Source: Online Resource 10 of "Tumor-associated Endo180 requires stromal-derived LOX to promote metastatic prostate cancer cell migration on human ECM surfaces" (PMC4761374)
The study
The authors place human metastatic prostate cancer cell lines (PC3, VCaP, DU145) on plastic, rat-tail type I collagen, or decellularized extracellular matrix (ECM) made by human fibroblasts or osteoblasts. They film how the cells move, and test the roles of the collagen receptor Endo180 and of matrix crosslinking by lysyl oxidase (LOX).

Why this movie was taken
It is one of twelve comparing three cell lines on four surfaces. It shows parental, untreated PC3 cells, a line from a lumbar vertebra metastasis, on ECM laid down by primary human trabecular bone osteoblasts, which were removed before PC3 cells were seeded. Single greyscale transmitted-light panel, apparently with no fluorescent marker. Stated timing: 2 frames/h for 24 h, played at 6 frames/s; the file has only 22 frames, so the real interval and span are unsure. No clock or scale bar is visible in the frames.

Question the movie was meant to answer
What shapes do PC3 cells take on this matrix, do they move singly or in groups, and how do they move?

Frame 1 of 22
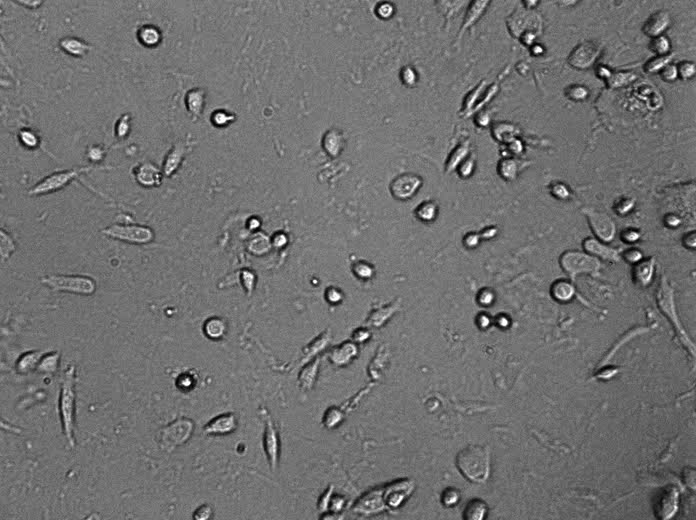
PC3 cells, which came from a prostate cancer metastasis in a lumbar vertebra, have been seeded onto matrix that bone osteoblasts secreted before being removed. Such matrix is typically rich in fibrillar collagen I and fibronectin. Tumour cells generally grip it through integrins, extend actin-driven protrusions, contract with myosin and release their rear. Endo180 binds and internalizes collagen, while LOX crosslinks the fibres and stiffens them. This untreated culture shows what PC3 cells do before either is manipulated.

The population is already mixed in its degree of adhesion. Many cells are compact and strongly refractile, so they are probably weakly spread, though some could be dying. At least one round cell, right of centre, has a bar across its middle that looks like a metaphase plate, so some are probably in mitosis. Others have flattened into spindles, broad-fronted cells with a narrow rear, or cells with long thin processes, so the matrix supports firm attachment. Most cells are single, with some pairs and loose clusters whose members keep separate outlines; the touching round pairs may be recent divisions or chance neighbours. Faint fibrils and textured patches between cells are probably matrix, though the large granular patch could be a very flat cell or osteoblast residue. Several neighbouring spindles share a diagonal axis, which hints at guidance by aligned fibres. Polarized shapes suggest migration, but a single frame cannot show it.

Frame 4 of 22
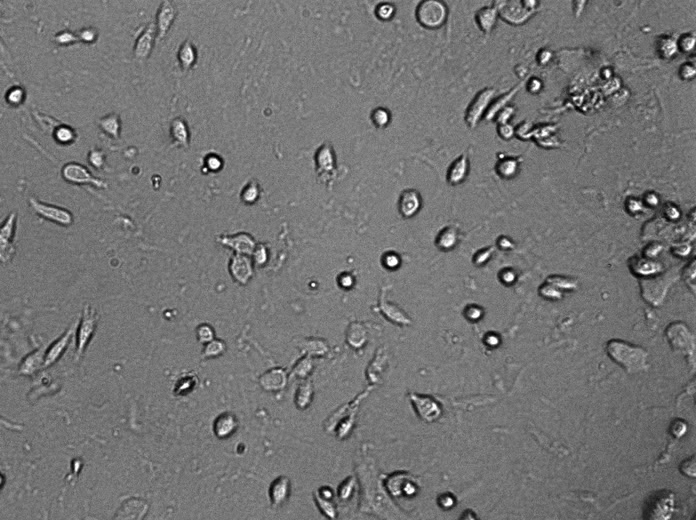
PC3 cells are now clearly motile, and they mostly move one at a time. Many shift by roughly a body length or more while the fibrils between them stay put, so this is crawling rather than drift. Neighbours meet and part repeatedly, which suggests weak, transient cell-cell adhesion.

Crawling involves large shape changes. Near the lower left edge, a spindle stretches a long thin tail behind a broader front, then shortens again, probably because myosin pulls in a rear that was slow to detach. Two compact neighbours become spindles almost parallel to it, which again hints at aligned fibres.

Some round cells were mitotic, not poorly attached. The round cell with the central bar, right of centre, splits into a touching pair by the next frame, on either side of the bar. A stationary round cell left of centre gives way to two smaller cells; near the upper left, a spindle rounds up and then splits into a pair, and a second round cell turns irregular before two elongated cells appear there.

The large granular patch pulls into a clumped mass more than a body length from where it lay, so it is probably a large granular cell contracting rather than fixed matrix, although a failing cell is possible.

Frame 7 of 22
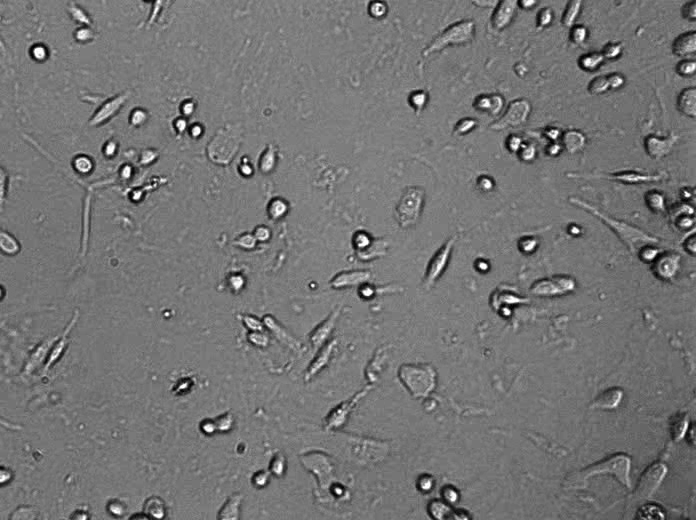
PC3 cells keep crawling mainly as individuals, switching quickly between compact and highly stretched forms. Near the right edge, compact and flat cells give way to one spindle drawn out at both ends and a broad-bodied cell with a very long tapering process. Such stretching probably reflects actin-driven extension at one end while the other stays anchored, and shortening follows when myosin pulls it free: at lower left, a cell several body lengths long appears and is gone by the next frame.

Matrix guidance gains some support, because a pair of spindles below centre stays parallel over several frames and, at upper left, a forked process meets a pre-existing fibril.

Contacts vary in duration. A cluster of compact cells at upper right reshuffles every frame, while the two cells right of centre that came from the barred round cell stay together, turning from side by side to end to end. Sister cells lingering after division are not collective migration.

The contracted granular mass is probably what respreads, next to its last position, into a flat granular cell with pulled-out corners at the upper edge; it is gone from view a frame later and leaves no scar. It was thus probably a live, large cell that crawled out of the field, not debris.

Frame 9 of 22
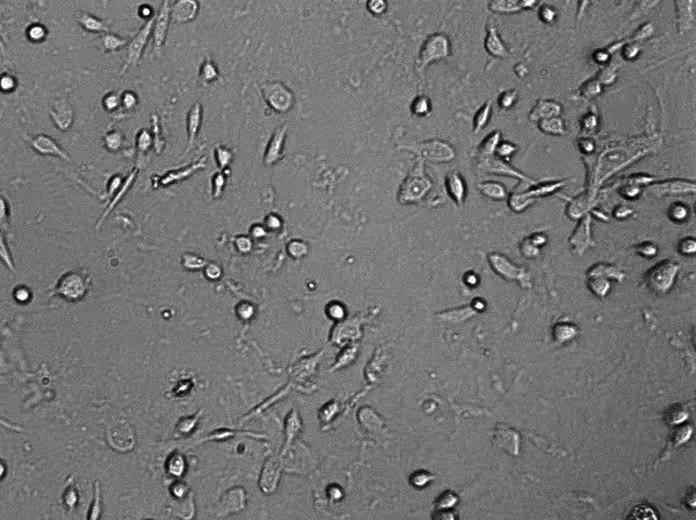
PC3 cells still migrate as individuals, but toward the right several very elongated cells now converge. A cell with a broad fan at one end and a thin process at the other crosses this area first. By the current frame, several flat arms radiate from one meeting point, with compact cells alongside. The sheet-like arm contains a nucleus-like oval, so at least part of this is a cell. It may be one giant flat cell or several overlapping cells, and a residual osteoblast cannot be excluded. Crossing paths could explain the gathering; nothing shows the cells advancing together.

Spread state appears to affect speed: a flat cell with a visible nucleus, above centre, barely moves, while most spindles relocate.

Guidance gains modest support. At upper left, the forked process is gone but the diagonal strand it met remains, as it has since the first frame, so the strand is probably a matrix fibre; a cell now lies along it, its short tail merging into the strand. Below centre, a cell keeps a long tail on the axis of the earlier spindles.

Nearby at upper left, an enlarged round cell is replaced by a side-by-side pair, probably a division.

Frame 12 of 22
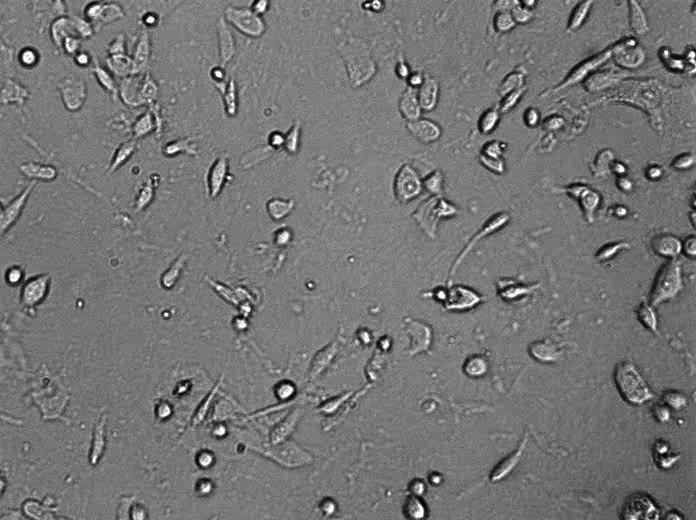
PC3 cells keep migrating as individuals, and the crowded meeting point toward the right breaks up almost at once. The compact cells and spindles scatter within one frame, so it was mostly crossing paths with weak adhesion. What remains is a large, granular, very flat cell with its own nucleus, so the sheet-like arm belonged to a cell. Its nucleus travels about two ordinary cell lengths away, and the cell by now bends into an arc with a concave edge, probably tensioned by actomyosin between anchored ends. It is probably a giant PC3 cell: giant cells are known in this line (PMC1828067), and similar ones appear in the companion films of PC3 on plastic and on collagen, where no osteoblasts had been. A residual osteoblast remains possible.

Right of centre, a cell now trails a thin curved tail about two body lengths long, suggesting slow rear release. Left of centre, a long spindle halves in length within one frame without leaving its place. The flat nucleated cell above centre still stays put, but so does a spindle lying along a fixed strand below centre, so elongation does not guarantee travel.

At upper left, the diagonal strand persists on both sides of a cell lying across it, so cells that touch this probable fibre do not always follow it.

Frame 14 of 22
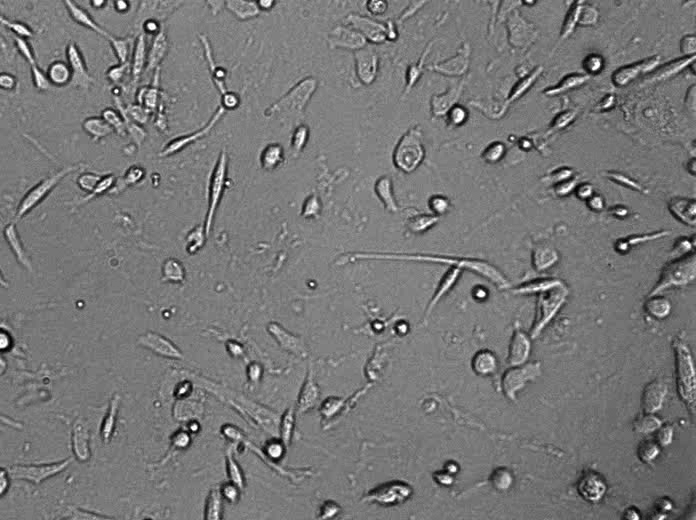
PC3 cells remain individual crawlers, and the most extreme elongation so far appears right of centre. A flat cell there, probably the one about half as long a frame earlier, is drawn out several body lengths, with a broad end and a thin, bulb-tipped process. The rear may still be anchored while actin extends the front, but both ends have moved outward, so this is not simple tail drag. Left of centre, the spindle that had shortened lengthens again almost in place, roughly doubling, which separates stretching from net travel.

The very flat granular cell loses its concave edge and respreads with its nucleus nearly fixed, probably because tension or anchorage changed. The flat nucleated cell above centre now shifts about a body length, so flatness does not mean immobility.

Compact cells at right briefly form a row, too new to call chain migration. At upper left, the diagonal strand persists while a spindle meets it at a steep angle, so contact with this probable fibre does not ensure alignment.

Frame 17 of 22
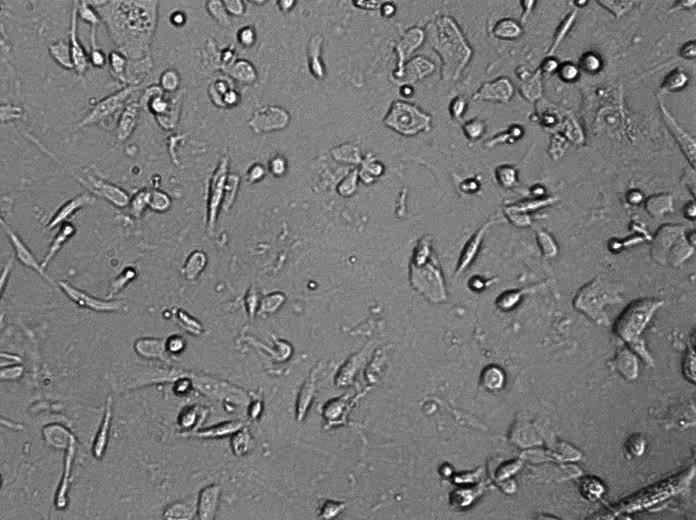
PC3 cells go on crawling singly, and the extreme stretch right of centre proves very short-lived: by the next frame the long process is gone, and a flat cell about half as long lies nearby, probably the same cell after retraction. The stretch was thus gained in one step and lost in the next, which fits an adhesion giving way under myosin tension. In deformable fibre networks, rear adhesion failure also causes sudden recoil (PMC6414652), but the fibrils here do not visibly move. Stretching can also last: at lower left, a thin flat cell stays drawn out over several body lengths across successive frames. The row of compact cells disperses at once, so it was not chain migration. A rosette of flat and compact cells above centre and two spindles end to end at left are equally new.

Shape change does not guarantee travel. The flat nucleated cell above centre remodels its edge and shifts back and forth with little net progress, while the spindle left of centre holds its place and axis. A round cell right of centre stays round without dividing and shifts between frames, so rounding need not mean imminent mitosis.

Another large, flat, granular cell enters at upper left, so the first is not unique; giant PC3 cells are likely, though residual osteoblasts remain possible.

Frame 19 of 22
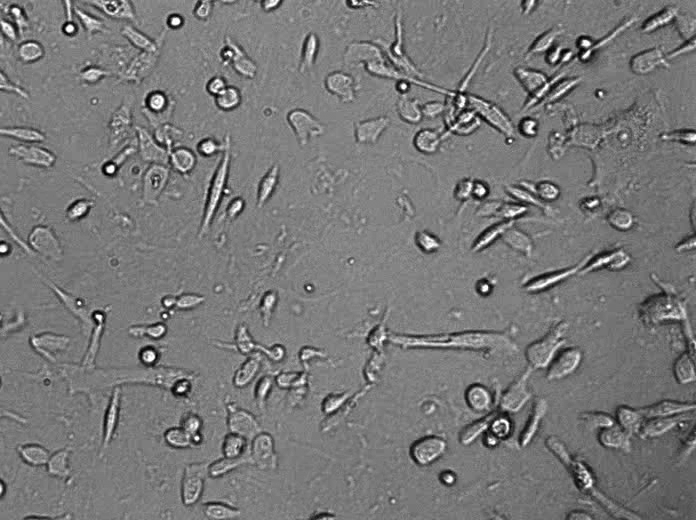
PC3 cells still crawl singly, and stretching within a single frame recurs. Just below centre, a broad spindle roughly doubles in length with little change of axis, extending at both ends until it touches a neighbour. Protrusion from two opposed ends, with neither yet dominant, probably explains this better than tail drag.

Encounters keep producing temporary structures. The rosette has scattered, while above and right of centre several long cells now overlap, their thin processes crossing at steep angles. Nearby cells thus do not share one fibre direction, which weakens any case for uniform matrix guidance. The flat nucleated cell cannot be followed confidently through this crossing. Further right, a tailed spindle first meets a compact cell, then two spindles lie tip to tip; contact is likelier than division, since no rounding precedes it.

The spindle left of centre still holds its place, and the persistent round cell still has not divided. The first giant flat cell spreads its edges again while its nucleus shifts by less than an ordinary cell length.

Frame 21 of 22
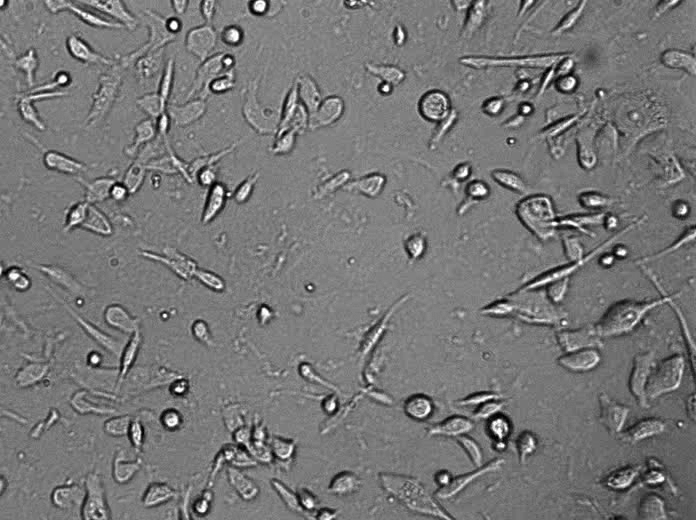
PC3 cells still crawl singly, and two long-stretched cells now shorten. The broad spindle below centre has gone within one frame, and a much shorter, fan-ended cell lies where its far half was, probably the same cell after losing its grip beside the neighbour. The long-stationary spindle left of centre holds its length for a further frame, then shortens to about half toward its lower end, suggesting its upper adhesion failed under myosin tension. Below centre, the spindle that lay on a fixed strand is replaced by a compact cell beside it, exposing the strand as separate material that the cell had been holding.

Others extend. One partner of the tip-to-tip spindles stays put while its thin process lengthens at each step; the other has left, so that contact was brief. Near the right edge, a thick granular cell flattens, exposing its nucleus, and shifts inward with a process trailing behind.

The crossing of long cells disperses at once. At that site, a large round cell lies exactly where a flat cell with a prominent nucleus was a frame earlier, perhaps that cell entering mitosis, but no division is visible.

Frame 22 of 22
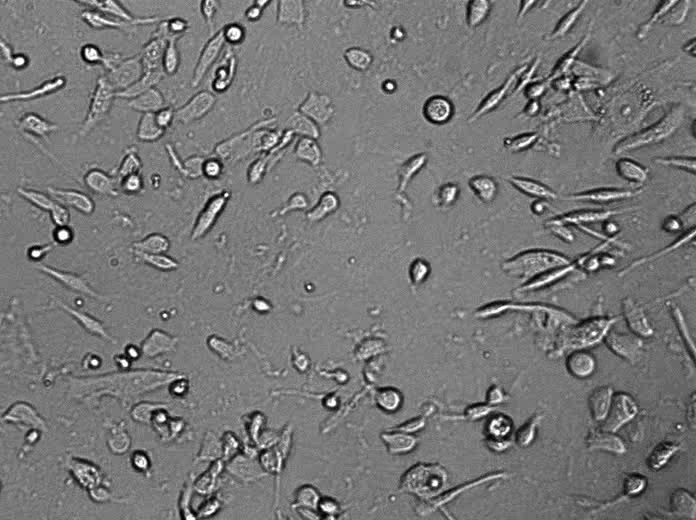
PC3 cells end the movie as they began, crawling singly and alternating between anchoring, stretching and recoil, but in a more crowded field: roughly 140 cells against about 90 in the first frame. The thick granular cell at lower right makes the clearest move: its nucleus shifts inward by most of a body length, a broad, ruffled edge spreads ahead against a neighbour, and its long rear process shortens to a faint strand reaching back toward the old tail tip. This fits actin pushing the front while myosin retracts a released tail. By contrast, the partner spindle that had been lengthening step by step keeps its body in place while its thin process shortens, so that extension was exploratory rather than the start of travel. At lower left, a thin flat cell is still drawn out over several body lengths, so long shapes do not always recoil quickly.

Just below the granular cell, a rounded cell lies where a flat oval one was; it may be entering mitosis, but no split follows. The large round cell above centre has not divided either. The giant flat cell's nucleus again barely moves as a spindle comes to lie beside it.

Small groups at upper left and right keep changing members. Across these frames, no sheet or lasting chain advances, and any guidance by matrix fibres remains local and unproven.

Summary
PC3 cells grip osteoblast-derived matrix, probably through integrins, and crawl by coupling actin-driven protrusion to myosin-driven rear retraction. In frame 1, compact refractile cells, some weakly spread and some probably in mitosis, lie among spindles and flat cells. By frame 4 many have moved about a body length past fixed fibrils, and several round cells have divided, including one with a metaphase-like bar in frame 1 whose daughters stay paired to frame 7.

Cells then alternate between stretching and shortening. An extreme stretch right of centre doubles in length at frame 14 and is lost at frame 15; another, gained at frame 19, is lost at frame 20. This suggests anchored ends failing under tension, although the mechanism is not directly visible. Encounters at frames 9, 17 and 19 form brief clusters that disperse. By frame 22 more cells look flat or elongated, and roughly 90 cells have become 140, through division, immigration or both. At the stated rate 22 frames span about 10.5 h; if they cover 24 h, each step is about 1.1 h. Division alone would need a doubling time near 17 h in the first case and 38 h in the second, which is more plausible for PC3. A companion film of control-transfected PC3 on this kind of matrix, with the same stated timing, has 48 frames.

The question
The movie answers this partly. Shape is clear: PC3 cells are mixed, from round to spindle, fan-fronted, broadly flat or extremely elongated, and individuals switch forms (frames 1, 7, 14, 19). They move mainly singly, with brief contacts; no sheet or lasting chain advances, and the frame 14 row and frame 19 crossing soon disperse. Movement looks mesenchymal: protrusion, stretching and rear retraction, clearest around frames 4, 14–15 and 19–22. Some compact cells also relocate while staying round (frames 14–19), so another mode is possible. The coarse, uncertain interval prevents reliable tracking and speeds. PC3 on plastic, in a companion film, also include round, spindle, very long and giant flat cells, so this mixture is not unique to osteoblast matrix. Fibre guidance is unproven, and the film cannot involve Endo180 or LOX.

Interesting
Stretching is partly uncoupled from travel. The spindle left of centre halves in length (frames 11–12), lengthens nearly in place (frame 14), stays there (frame 19), then halves again (frame 21). Opposed protrusions or strong anchorage could explain this. I am fairly confident of the behaviour, not its cause; fast imaging with labelled actin and paxillin, plus myosin inhibition, would test it.

Very large, flat granular cells contract, relocate and respread. One probably leaves through the upper edge (frames 1–5); another moves about two ordinary cell lengths (frames 9–12), then repeatedly remodels its edge while its nucleus wanders with little net travel (frames 13–22). Similar cells occur with PC3 on plastic and on collagen, where no osteoblasts had been, and giant cells are known in this line (PMC1828067), so polyploid or multinucleated PC3 cells are the likelier reading, although only one nucleus is visible here. Surviving osteoblasts cannot be excluded; pre-labelled PC3 cells, DNA-content measurement and an unseeded matrix control would decide.

Two fixed diagonal strands, at upper left and below centre, persist throughout (frames 1–22) and are probably matrix or residue. Cells lie along them (frames 9, 12), but also across or at steep angles (frames 12, 14). Below centre, a cell body stays at the strand's lower end until about frame 20, then the strand lies bare. Local adhesion is likely but guidance weakly supported; collagen and fibronectin labelling with dense cell tracking could separate it from chance.

